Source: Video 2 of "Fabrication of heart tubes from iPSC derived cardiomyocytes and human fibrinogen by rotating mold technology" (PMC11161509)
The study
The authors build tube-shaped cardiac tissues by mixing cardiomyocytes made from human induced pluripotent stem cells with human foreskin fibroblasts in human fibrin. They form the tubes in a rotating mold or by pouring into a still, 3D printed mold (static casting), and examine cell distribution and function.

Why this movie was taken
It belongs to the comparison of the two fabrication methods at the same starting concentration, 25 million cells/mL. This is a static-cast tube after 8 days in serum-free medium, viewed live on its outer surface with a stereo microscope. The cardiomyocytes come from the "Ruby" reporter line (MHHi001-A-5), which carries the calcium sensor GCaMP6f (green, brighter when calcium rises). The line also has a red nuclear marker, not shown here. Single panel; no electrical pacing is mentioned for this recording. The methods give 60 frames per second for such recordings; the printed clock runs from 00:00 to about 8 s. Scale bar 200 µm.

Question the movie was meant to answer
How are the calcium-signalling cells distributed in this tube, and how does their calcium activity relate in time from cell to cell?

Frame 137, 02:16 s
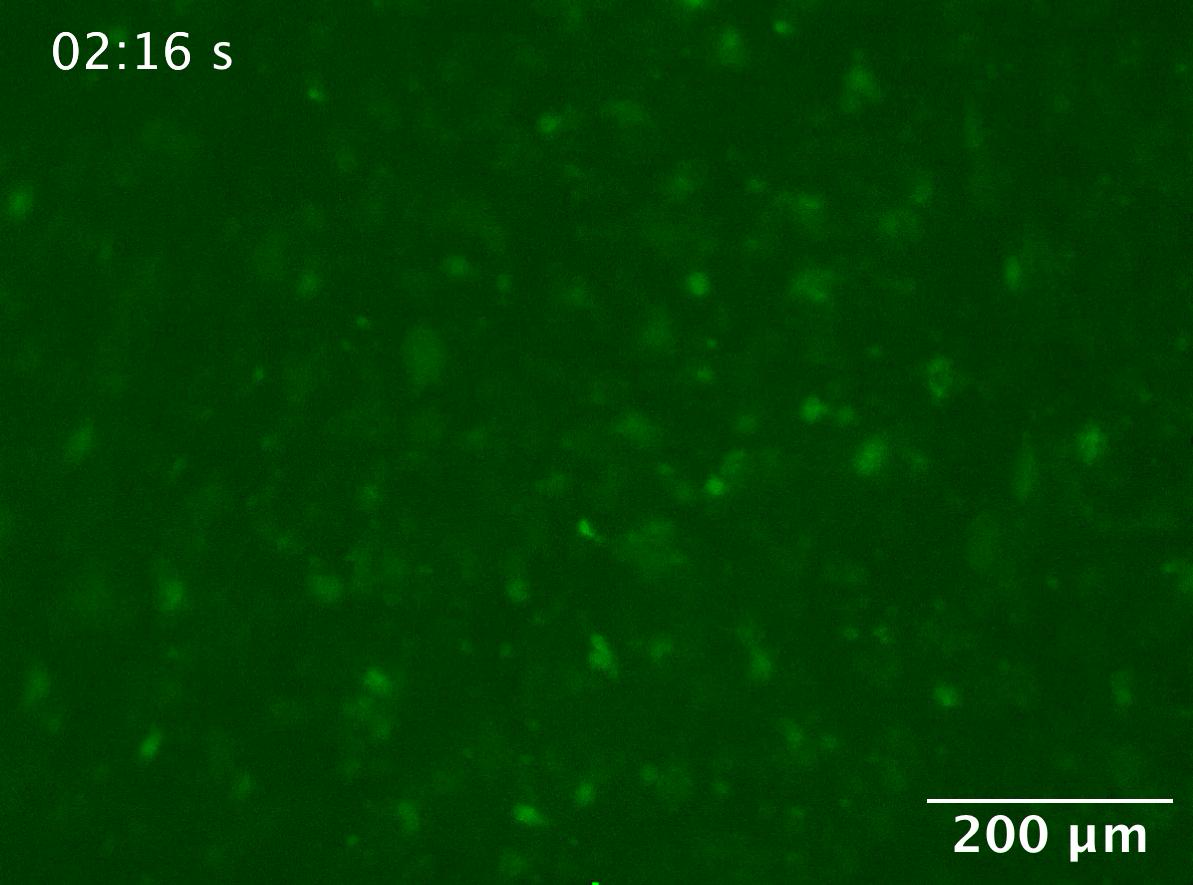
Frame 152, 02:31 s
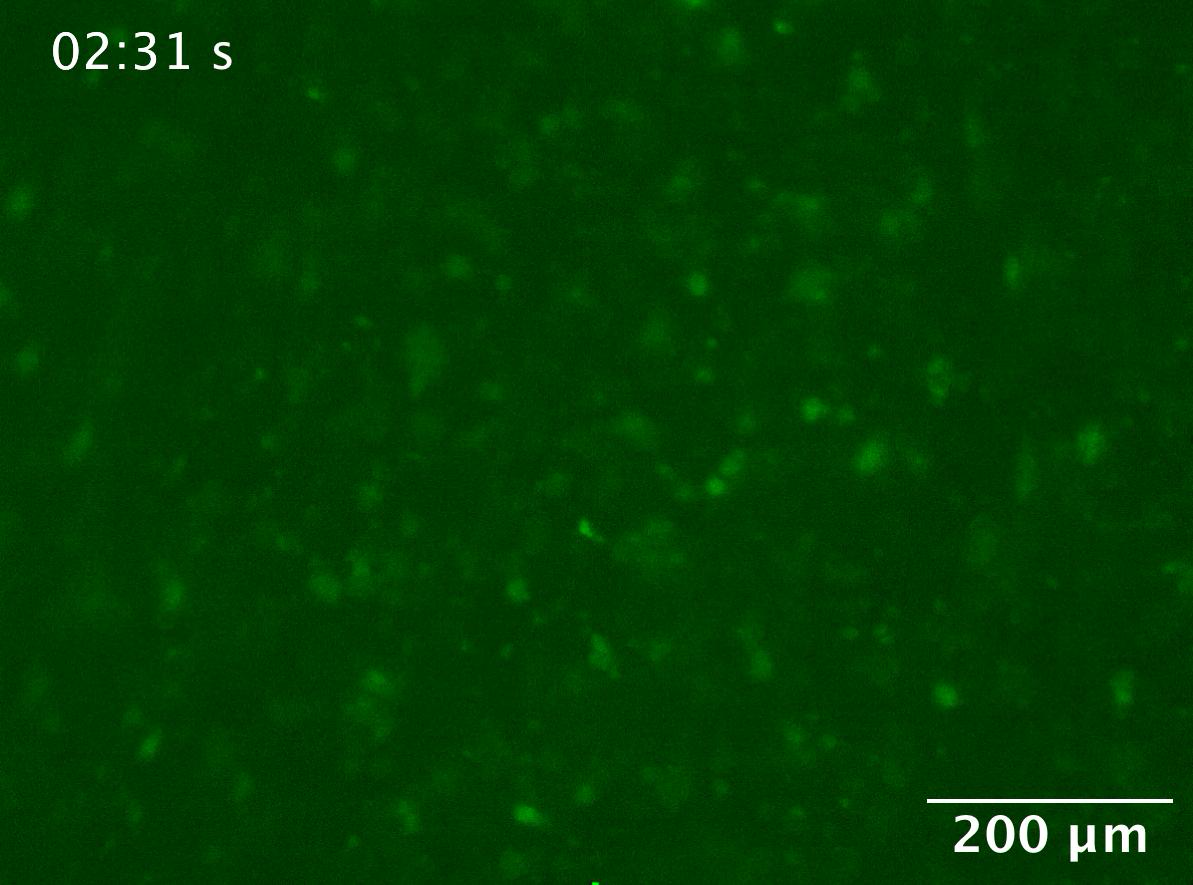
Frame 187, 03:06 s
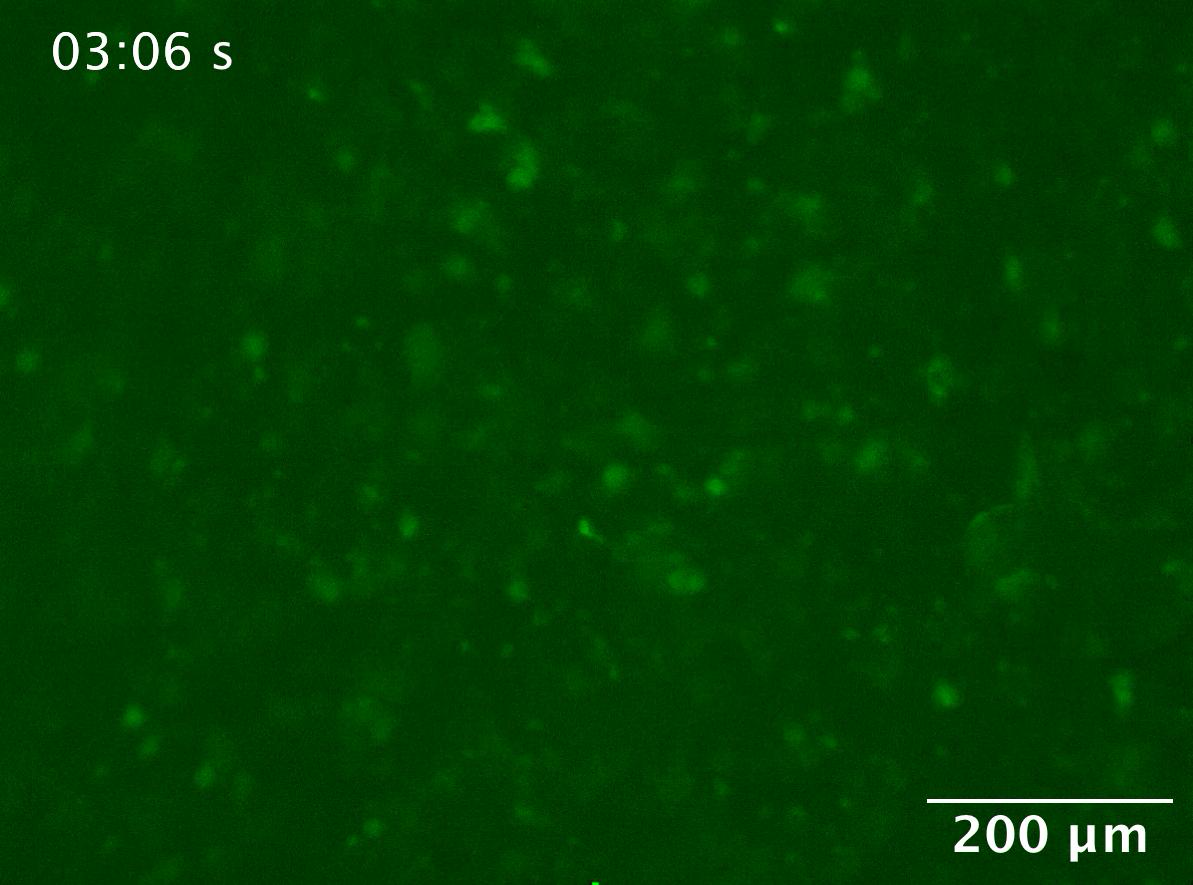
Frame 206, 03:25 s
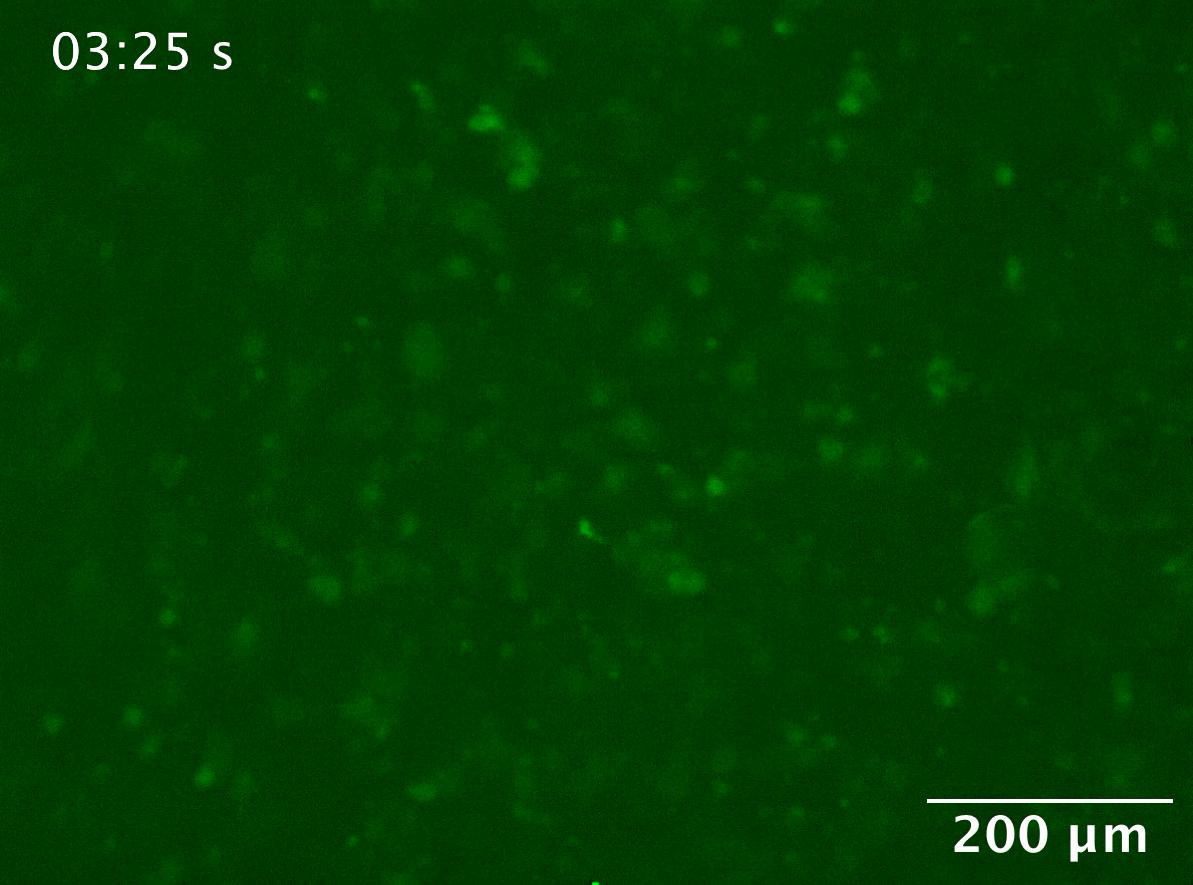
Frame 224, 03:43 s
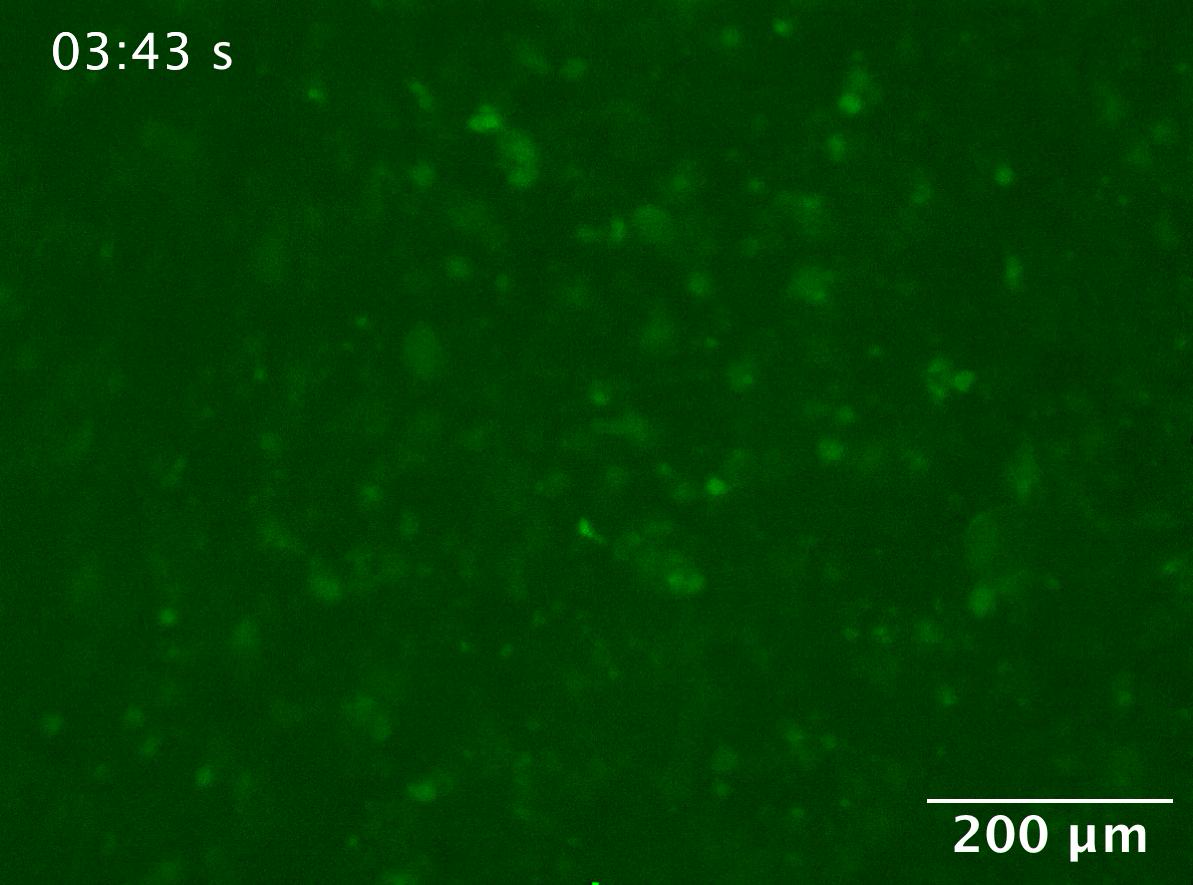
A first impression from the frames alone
Adjoining cells swap roles: each fires while its partner stays faint. From about frame 123 to 156 the lower compact body is bright and the upper one faint. From about frame 256 to 313 the upper one is bright and the lower remains a faint tail. The upper region lights again at frames 482-497. Most other split pairs in the notes carry the caveat that the steady partner may be unable to fire. Here both members appear able to cycle calcium, so this is stronger evidence for missing effective coupling at near-contact distance. The cause (few gap junctions, matrix between them, different depths) is inferred.

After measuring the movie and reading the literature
Two neighbouring heart cells flash at different times
In a loosely packed lab-made heart tube, two bodies about 29 µm apart had their large calcium flashes at different times in 3 of 3 events, as most pairs in this tube do, but they also shared weak glows, so the movie cannot show that they are fully uncoupled.

Heart muscle cells that are electrically joined fire together. The first reader proposed that two touching bodies in this loosely filled tube take turns, and so lack coupling.

What cannot be tested comes first. Contact, depth, gap junctions and the response to pacing are not visible in a widefield calcium movie. The cause therefore stays open.

The large flashes are separate. The bodies sit about 29 µm apart and do not move. In 3 of 3 large events only one is strongly lit: lower +29 with upper +14, upper +66 with lower +5, upper +45 with lower +1. The lower fires only once, so this is not a repeating rhythm.

The weak signals speak against full separation. The upper site's small rise in the first event is real and begins one picture refresh before the lower flash. In the second event a spot between them, 10 µm above the lower centre and differently shaped, rises with the upper body. With cut-offs at 10-15% of peak, the two are lit together more than chance (P=0.01, eight cut-offs tried). From 20% upwards overlap matches chance, and from 30% it is zero, as in 65-79% of random time shifts. An overlapping dim cell or weak coupling could each explain the shared glow.

Is taking turns special here? No. By a strict criterion 21 of 24 pairs 25-30 µm apart and 51 of 58 pairs 30-40 µm apart alternate, just what time-shifted traces give. In two dense rotating-mold movies, at lower magnification, the same measure finds 0 of 24,848 and 19 of 24,868. Against a purely independent picture, pairs 20-30 µm apart show slightly more co-activity than shifted traces, and pairs under 20 µm clearly more, where one cell may be counted twice.

The best reading, at about 65%, is two self-active cells whose large transients are not passed one-to-one. It applies to this pair and this one static-cast movie. The useful part is that both bodies can carry a calcium rise, so a dead partner is not the explanation. Weak graded coupling stands at about 20%.

The paper already reports 'uncoordinated flashing' of isolated cardiomyocytes in this movie, plots four regions out of step, and says compaction brings synchrony. I saw no neighbour-pair analysis there. Independently beating neighbours that synchronise after contact were shown in agar chambers in 2004. This is a pair-level example of the paper's own conclusion.

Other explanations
1. Bodies not in contact or at different depths, 'adjoining' only in projection. About 50%, compatible with the best explanation. For: widefield view; Figs 4i and 5g show cells scattered in the wall. Against: they look joined at rest.

2. Three or more overlapping cells: U, compact L, and a dim body between. About 50%, compatible. For: 12 px offset, low pattern correlation. It would also explain the shared weak glow. Against: an elongated L plus U's flank would look similar.

3. Weak or partial coupling, each event passing in reduced form. About 20%. For: overlap at 10-15% thresholds beyond chance; U +14 with L's flash, middle +21 with U's. Against: event 3, U +45 with L +0.7 (film ends early); U begins before L in event 1, within coarse refresh; significance only at the two lowest of eight thresholds.

4. One cell with local calcium release at two ends. About 8%. For: dumbbell outline at rest. Against: centres about 30 µm apart, separate round bodies.

5. One body that moved. Under 2%: both sites visible in both main events, fixed centroids.

6. Glare or compression artefact. Under 3% for the alternation: an isolated cell falls to about 2% at 36 px; events are 100+ frames apart.

7. Active exclusion. Under 3%: alternation counts equal the shifted null.

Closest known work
NEAREST, opened: PMC11161509 (source; text and Figs 3-6, 8): same recording, uncoordinated flashing reported and plotted for four regions. Left as new: only that one close pair, and close pairs in general in this movie, follow the same rule, with a weak shared glow. That is a detail, not a new finding.

PMC517946 (passages opened): two isolated rat cardiomyocytes in adjacent agar chambers beat independently, then synchronise about 90 min after contact. Same: neighbours on separate clocks. Differs: 2D chambers, contact controlled and seen.

PMC3123623 (passages opened): two mouse cardiomyocytes with different rhythms synchronise through a fibroblast and sometimes lose synchrony. Differs: 2D, contact visible.

PMC8178324 (passages opened): isolated cells have scattered beat intervals, clusters a common one. Differs: no 3D gel pairs.

PMC3197640 (passages opened): fibrin heart tissues contract coherently only 5-10 days after casting; whole tissue.

PMC10528042 (passages opened): isolated iPSC cardiomyocytes in fibrin fibres act 'more individually'; no pair traces.

PMC13271624 (passages opened): connexin-43 vesicles improve synchrony; a 2D intervention.

PMC4710702 (opened by keyword, no match): calcium synchronisation in iPSC cardiomyocyte clusters; abstract opening only.

PMC4290493 (not opened): calcium variation between adjacent myocytes in intact mouse heart.

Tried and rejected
- Moving cell: rejected by fixed centroids and ≤0.2 px drift.
- Glare as the cause of U's faint rise: rejected by same-distance ring and fall-off of isolated cells.
- Compression: limits timing to ~10 frames, cannot create the separation.
- NMF with 2-4 components (3 and 4 inspected): separates U and L, does not settle the number of cells.
- Automated peaks merged L with the middle body at (761,655) and gave r=0.69 with U, Jaccard 0.47; this went against the alternation. Hand-placed discs on L give r=0.25. Population counts share this merging and splitting limit.
- Alternation as evidence of exclusion: rejected, counts equal the shifted null.
- 'Zero overlap' as a general statement: rejected, holds only at thresholds of 30% and above.
- 'Neighbours are no more co-active than distant cells': narrowed, since there is a slight excess at 20-30 µm and a clear one below 20 µm.

